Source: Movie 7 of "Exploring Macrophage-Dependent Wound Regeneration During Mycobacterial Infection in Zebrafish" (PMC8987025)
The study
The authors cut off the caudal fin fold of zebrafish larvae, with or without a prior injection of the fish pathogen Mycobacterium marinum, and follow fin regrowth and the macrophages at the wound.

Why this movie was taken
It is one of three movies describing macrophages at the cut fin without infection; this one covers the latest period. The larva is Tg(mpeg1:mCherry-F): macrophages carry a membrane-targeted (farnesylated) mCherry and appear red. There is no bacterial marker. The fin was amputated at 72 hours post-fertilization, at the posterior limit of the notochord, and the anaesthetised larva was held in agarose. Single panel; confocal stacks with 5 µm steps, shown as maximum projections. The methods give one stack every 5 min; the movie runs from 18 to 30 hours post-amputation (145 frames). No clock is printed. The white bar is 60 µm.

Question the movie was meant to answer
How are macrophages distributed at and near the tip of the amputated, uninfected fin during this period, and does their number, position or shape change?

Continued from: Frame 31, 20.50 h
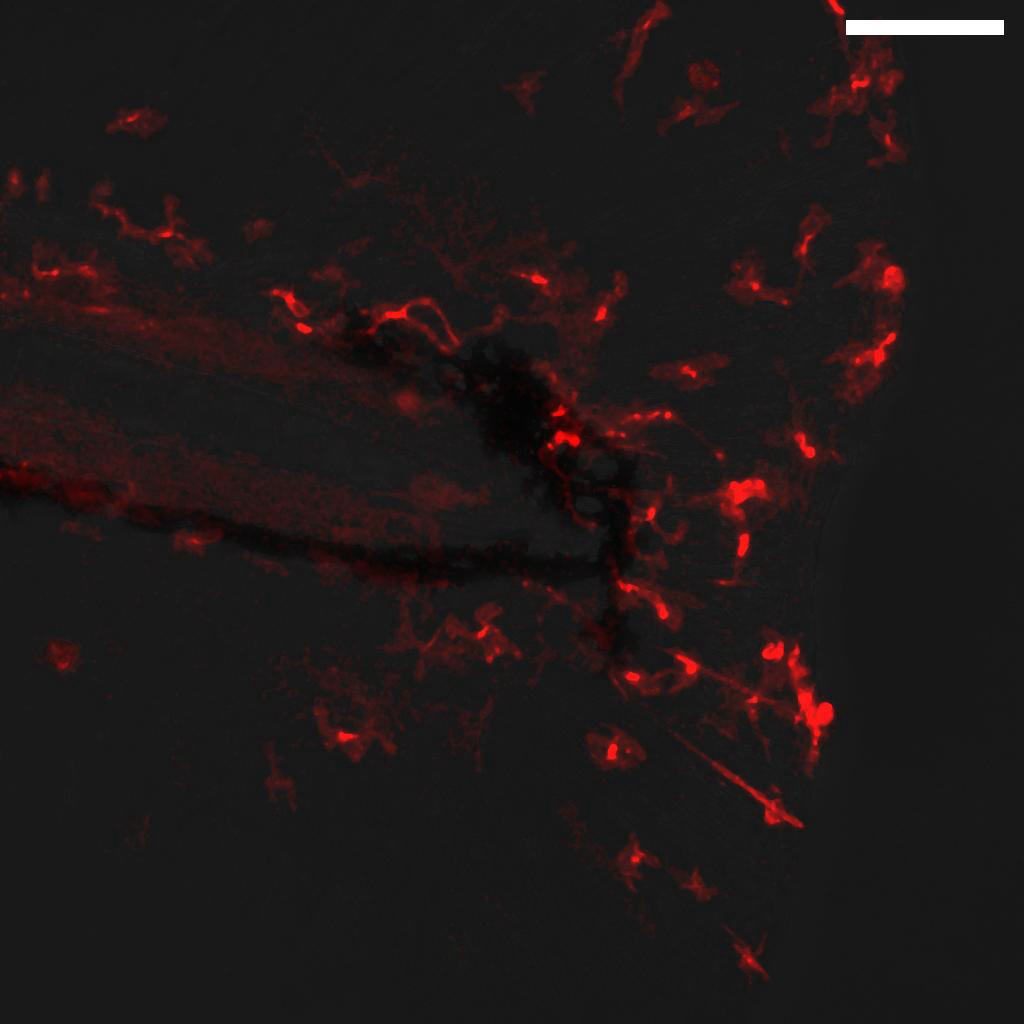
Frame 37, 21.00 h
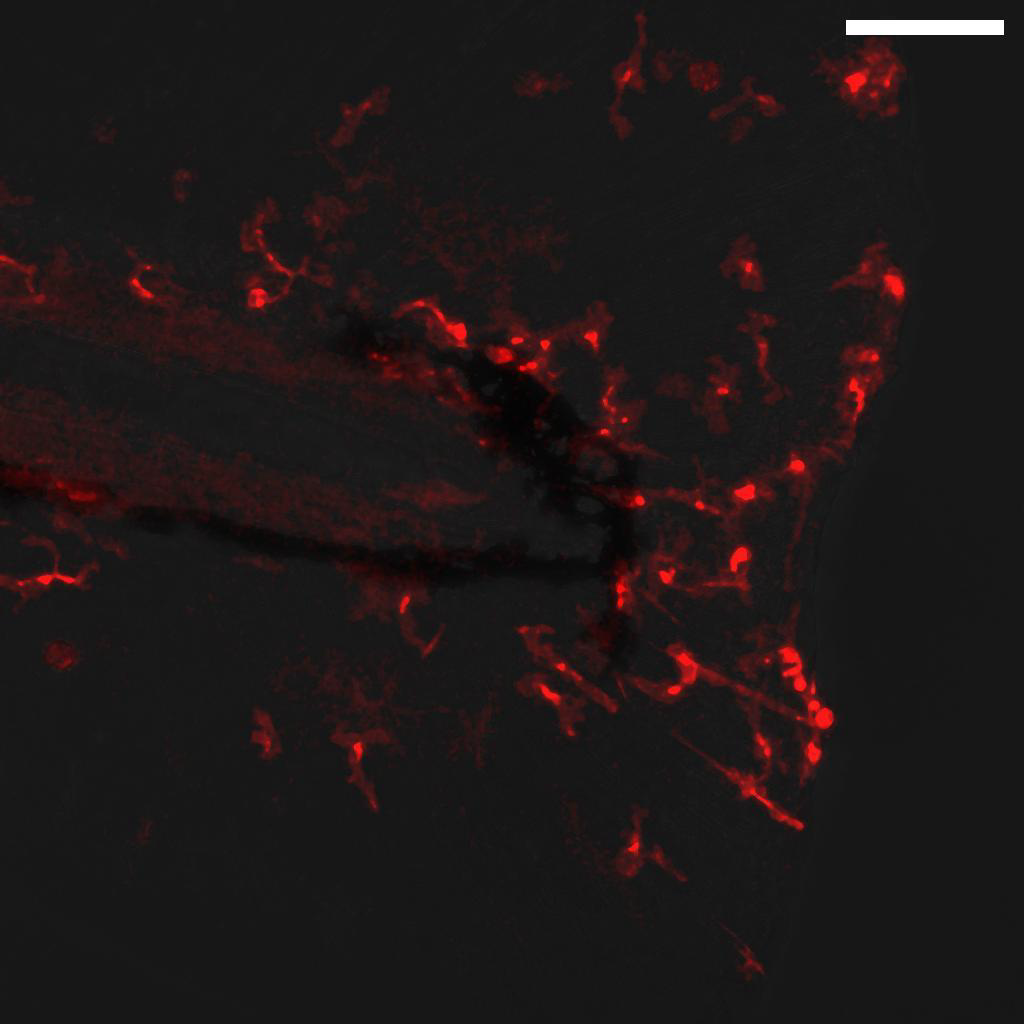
The macrophages are rebuilding the connections along the wound edge. By 20.92 h, a curved cell just beyond the notochord tip has straightened onto the fixed line toward the margin; by 21.00 h, bodies and thin processes nearly link the pigment to the dorsal string, and a strand again descends along the central margin. The bridge there is recurrent, probably because cells reuse the same guides.

In the ventral fold, one macrophage stretches about 25–30 µm tailward while a neighbour apparently backs headward. They end nearly parallel to the fixed tracks, so shared guidance does not impose one direction. A branched cell also enters view beneath the notochord by 20.75 h, suggesting continued supply from the trunk.

Macrophages thin out within the tip pigment and gather along its dorsal edge, though pigment may hide some. The ventral edge cluster resolves into rounded bodies, either compact cells or lobes of fewer cells, while its bright round member stays put.

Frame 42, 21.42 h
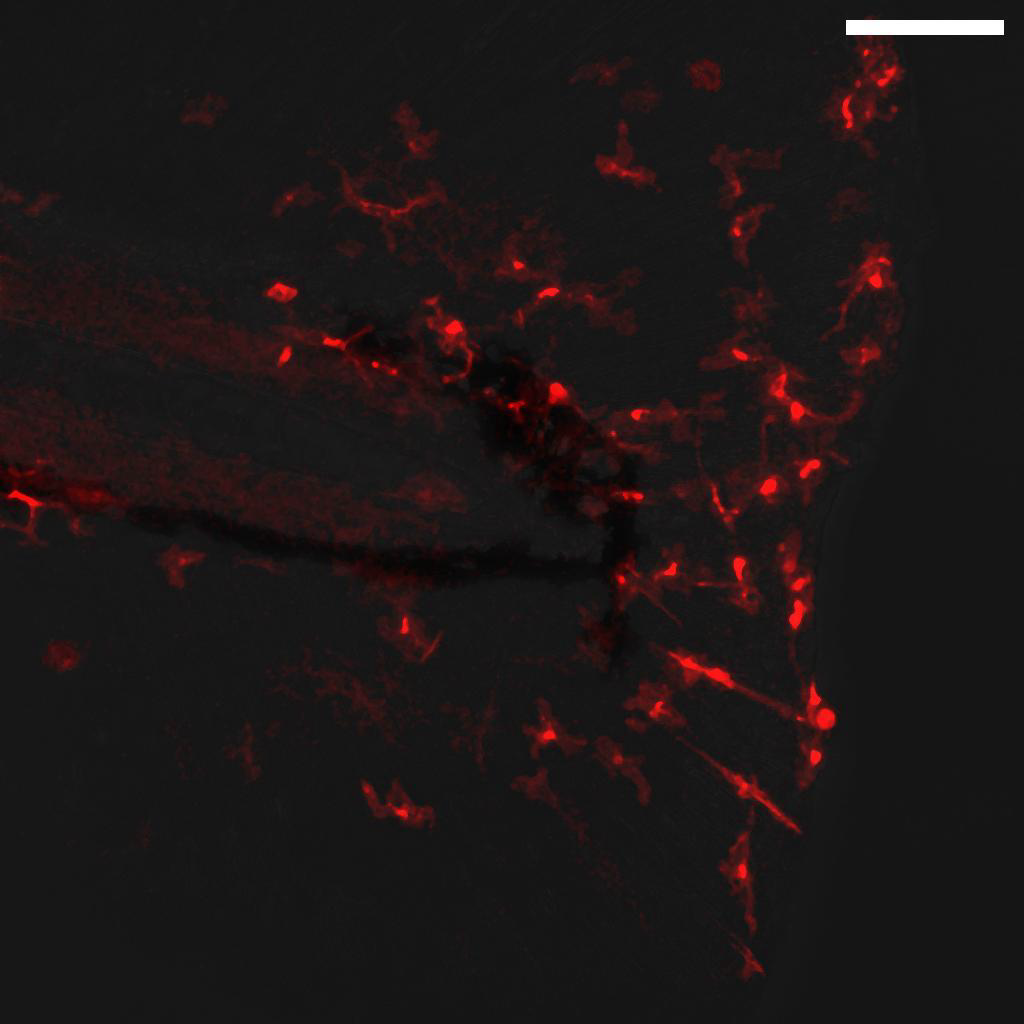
The macrophages keep redistributing, and the margin bridge turns over as its cells move. The strand down the central margin connects dorsal and ventral cells at 21.08–21.25 h, while part of the ventral edge cluster slides roughly 20 µm dorsally, mostly after 21.17 h. The connection then breaks, leaving the stationary bright round cell more isolated. In the dorsal string, a bright body now lies about 25 µm inside the edge, joined to it by a curved process; either a string cell withdrew or an inner cell met it.

On the upper ventral track, a hooked macrophage straightens into a spindle by 21.17 h, supporting contact guidance. Another apparently crosses the lower track and heads ventrally nearly 50 µm, so these guides do not confine cells. The line from the notochord tip fades as bodies leave it, perhaps because its label was mostly cell process.

Headward, a branched dorsal-fold cell travels about 45 µm tailward and spreads, while macrophages re-enter the tip pigment. The dorsal corner cluster also loosens along the margin.

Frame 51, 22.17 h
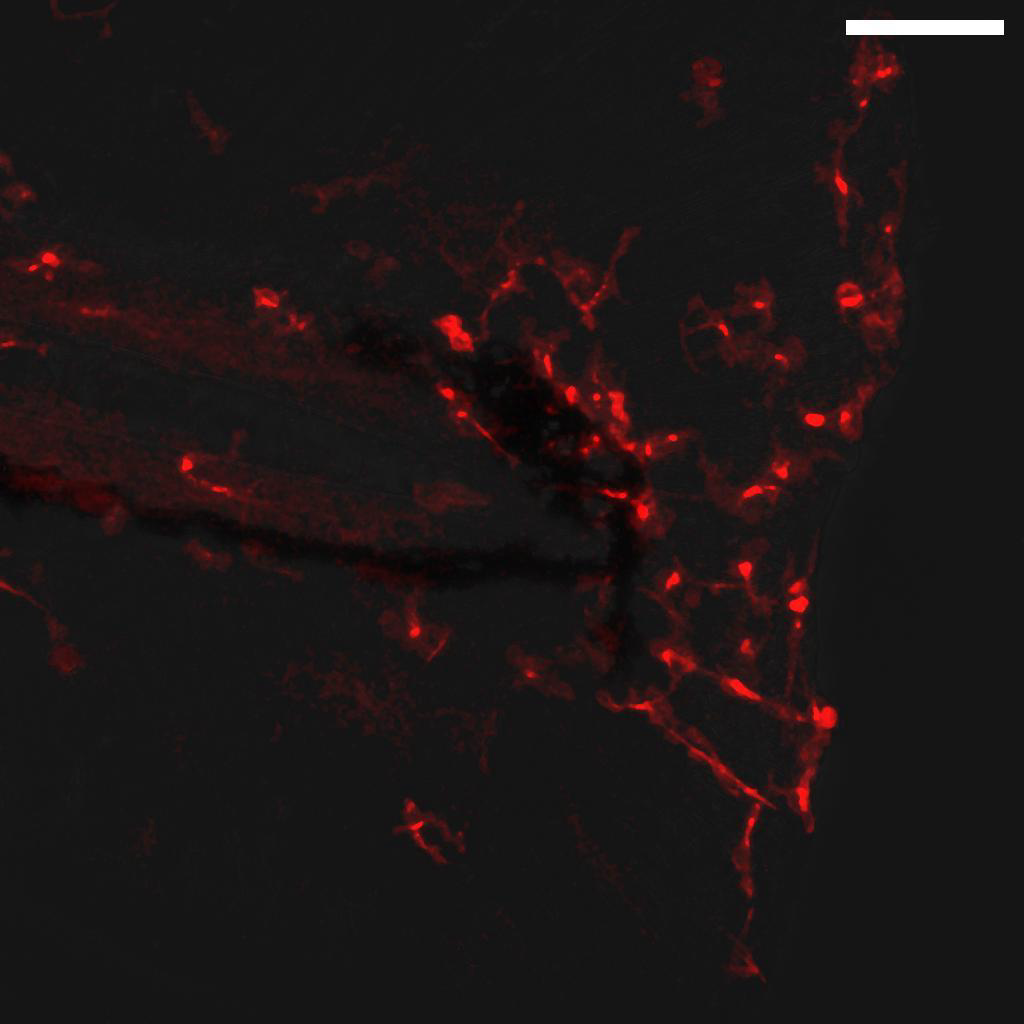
The macrophages are regrouping along the tissue borders, leaving the middle of the dorsal fold sparse. Between 21.42 and 21.83 h a cell leaves the dorsal corner cluster and moves about 30 µm ventrally along the margin, then stretches into a strand linking the corner to the string below; a nearby dorsal-fold cell approaches the edge but turns back headward. Others line the dorsal edge of the tip pigment, densest around 22.0 h. Local cues may hold them there, although this marker cannot reveal any signal.

From 21.50 h a macrophage arches around a dark mass within that pigment, and it has let go by 22.0 h, again favouring probing. Nearby, another rounds into a bright ring, then becomes two-lobed by 22.17 h; a vacuole, rounding or early division could all explain this.

Ventrally, an inner-fold cell extends onto the lower track, and thin strands still trace the central margin, supporting reuse of guides. The bright round edge cell holds its place. Headward, a macrophage apparently leaves the ventral stripe and crawls about 45 µm tailward over the notochord after 21.83 h, so trunk cells may still replenish the fin.

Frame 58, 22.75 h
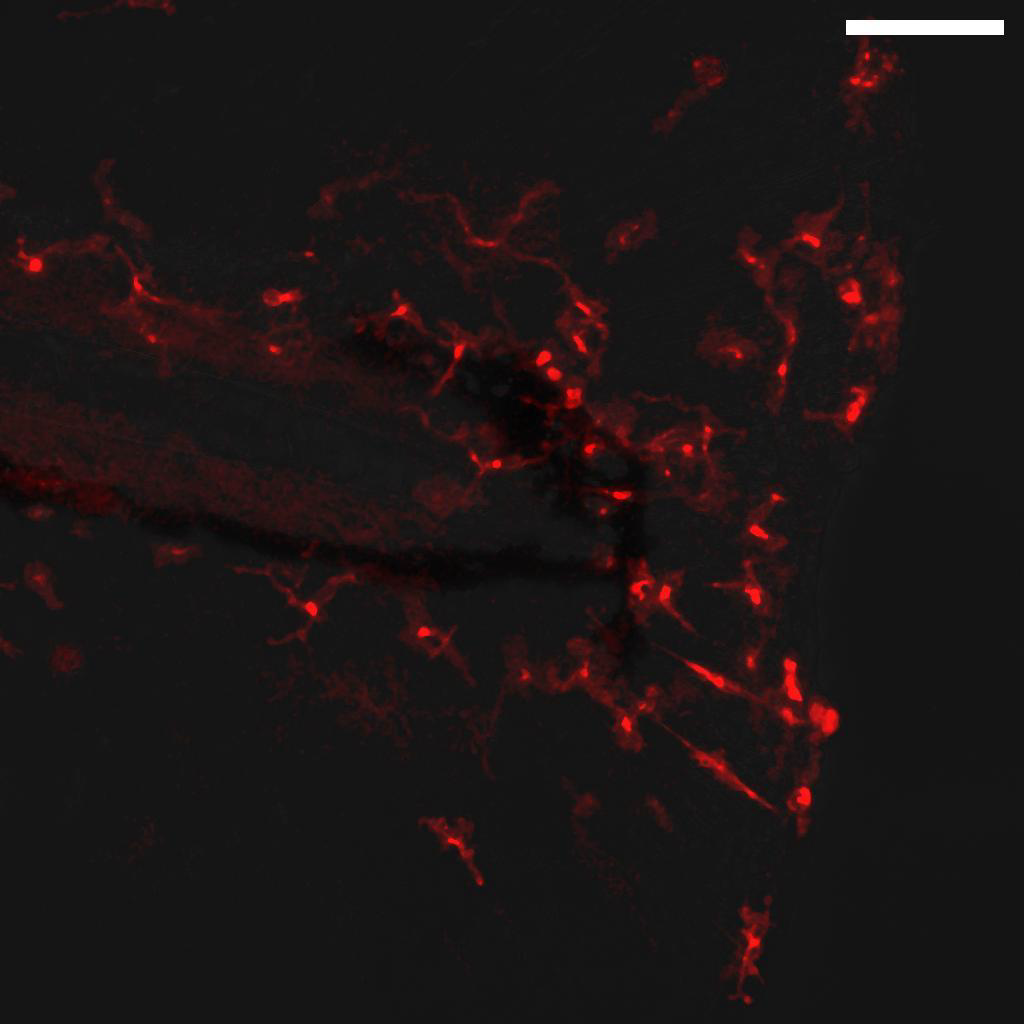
The macrophages break their marginal links again and regroup, while the trunk supplies another cell to the fin. The one crawling over the notochord runs about 60 µm tailward, reaches the ventral pigment stripe at 22.50 h, then squeezes through and spreads as a branched cell in the ventral fold. This strengthens the case for replenishment.

At the central margin, bright bodies slide about 30 µm ventrally, mostly by 22.33 h, toward the unmoving round cell, and their strand disappears. The link to the dorsal corner breaks after 22.58 h as its cell moves ventrally and inward. Far ventrally, a long marginal strand draws into one compact branched cell. On the two fixed tracks, the chains resolve into spindles with tapered ends, probably cells stretched along actinotrichia.

The two-lobed body on the dorsal pigment stretches at 22.25 h, then becomes two branched bodies about 20–25 µm apart. That disfavours a vacuole, but division and separation of two touching cells both remain possible.

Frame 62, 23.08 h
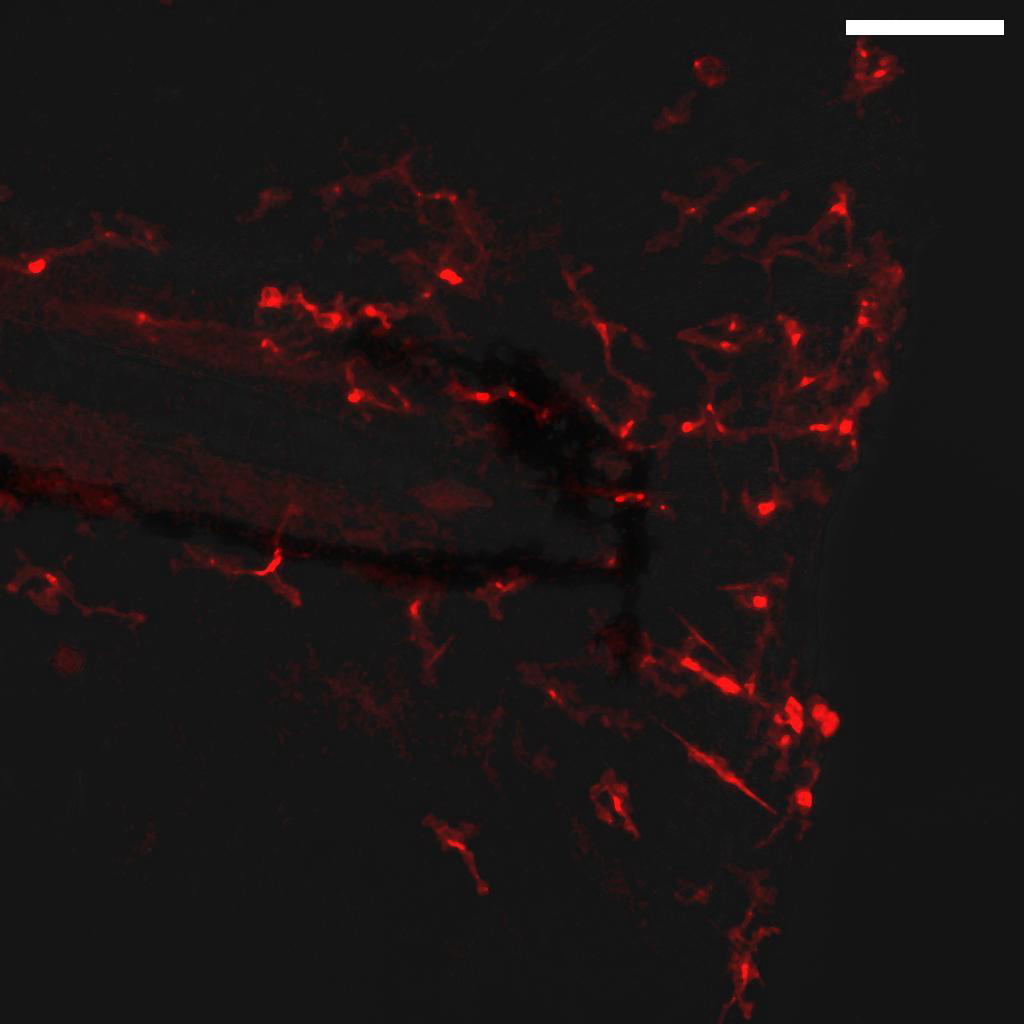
The macrophages now stream headward off the dorsal side of the notochord-tip pigment. One runs nearly 60 µm along its notochord-facing edge; two others hold, then apparently leave after 23.00 h, each covering about 30 µm in five minutes. That is faster than earlier runs, so residency at this border is temporary.

Distally, the edge stays occupied. Dorsal corner cells open from compact bodies into a branched mesh, and bodies and thin processes again link the tip pigment to the dorsal string, nearly straight along the fin's axis. Just ventral to the tip, a macrophage stretches into a spindle nearly parallel to the upper ventral track by 22.92–23.00 h, leaving a thin line, perhaps revealing another actinotrichia-like guide. The bright round edge cell remains.

Farther headward, a branched ventral-fold cell reaches the ventral pigment stripe and apparently extends a process across it by 23.08 h. Traffic there may run both ways, weakening my case for net replenishment.

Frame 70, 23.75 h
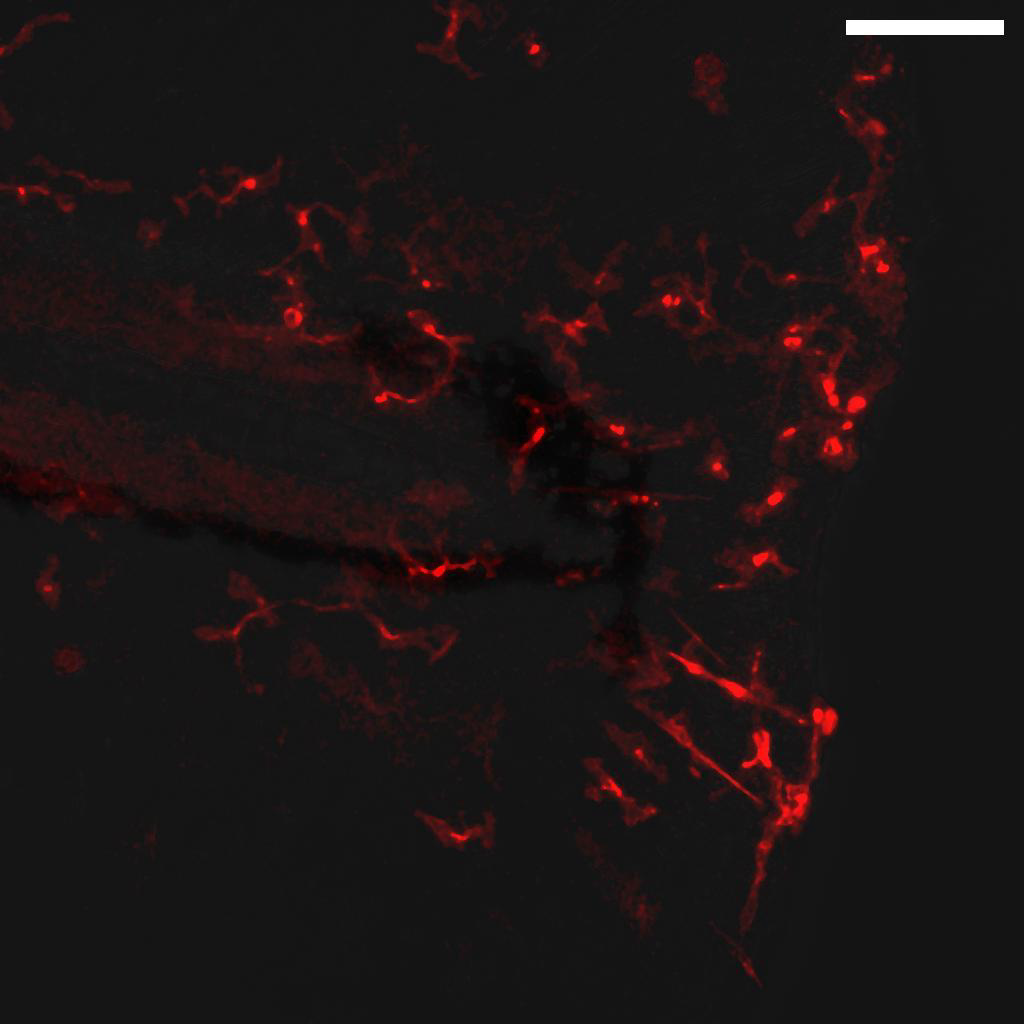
The macrophages keep trading places between compartments, and the edge stays occupied. The ventral-fold cell completes its crossing: by 23.33 h its body lies on the notochord side of the pigment stripe, then it turns tailward, ending about 60 µm from its start. Crossing inward therefore need not mean leaving the tip, and the stripe is permeable both ways.

The headward stream along the dorsal pigment also proves brief, as a macrophage there moves roughly 40 µm back into the tip pigment after 23.42 h. From the dorsal fold, one apparently runs over 90 µm dorsally at about 2 µm/min. At 23.67–23.75 h, one or two cells curve around a dark mass, more likely probing.

Distally, the pigment-to-string link dissolves by 23.33 h. The lower string condenses into bright rounded bodies, perhaps retracted cells or lobes, leaving the inner dorsal fold sparse. Marginal strands meanwhile reach the dorsal corner and join the ventral cells; the bright round cell and straight tracks remain.

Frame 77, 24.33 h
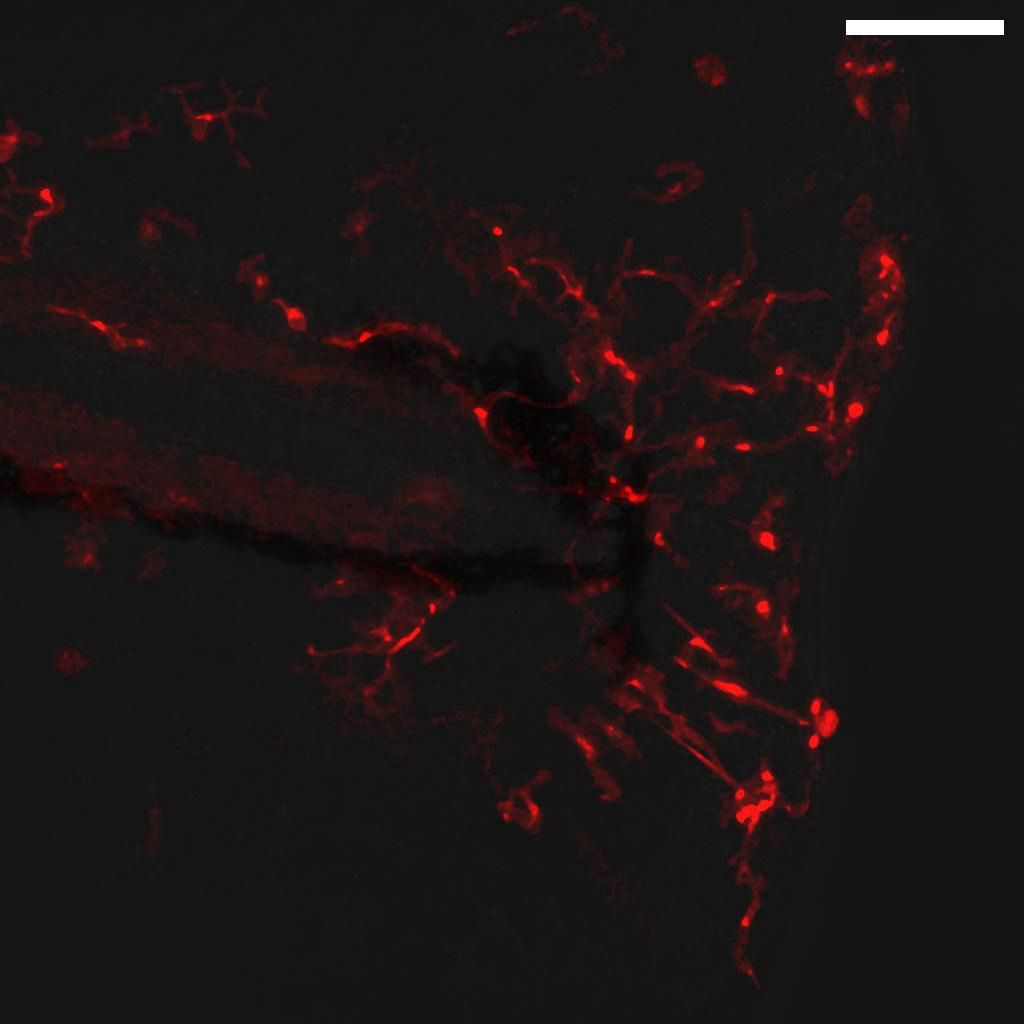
The macrophages refill the inner dorsal fold with branched cells, while the edge stays occupied but loosens. By 24.33 h several have spread long processes there, and bodies and processes again link the tip pigment to the dorsal string, mostly in the last five minutes. Protrusion, rather than body migration, probably makes much of this rapid link. The marginal strand into the dorsal corner breaks, and the lower string keeps fewer bright bodies, perhaps because cells moved inward.

Ventrally, the macrophage that had crossed to the notochord side slides along inside the pigment stripe, emerges from it by 24.00 h and branches in the ventral fold. It has made a round trip of about an hour, so crossing the stripe need not be exchange with the trunk. The thin line nearly parallel to the upper track now holds a spindle-shaped body, strengthening its case as another fixed guide. The distal cluster draws about 15 µm inward, leaving a thin hooked process. The bright edge cell stays but looks lobed, so it may be more than one cell.

A macrophage rings a dark mass at 24.00–24.17 h, then opens into an arc, again favouring probing. Another runs about 30 µm headward dorsal to the notochord after 24.17 h.

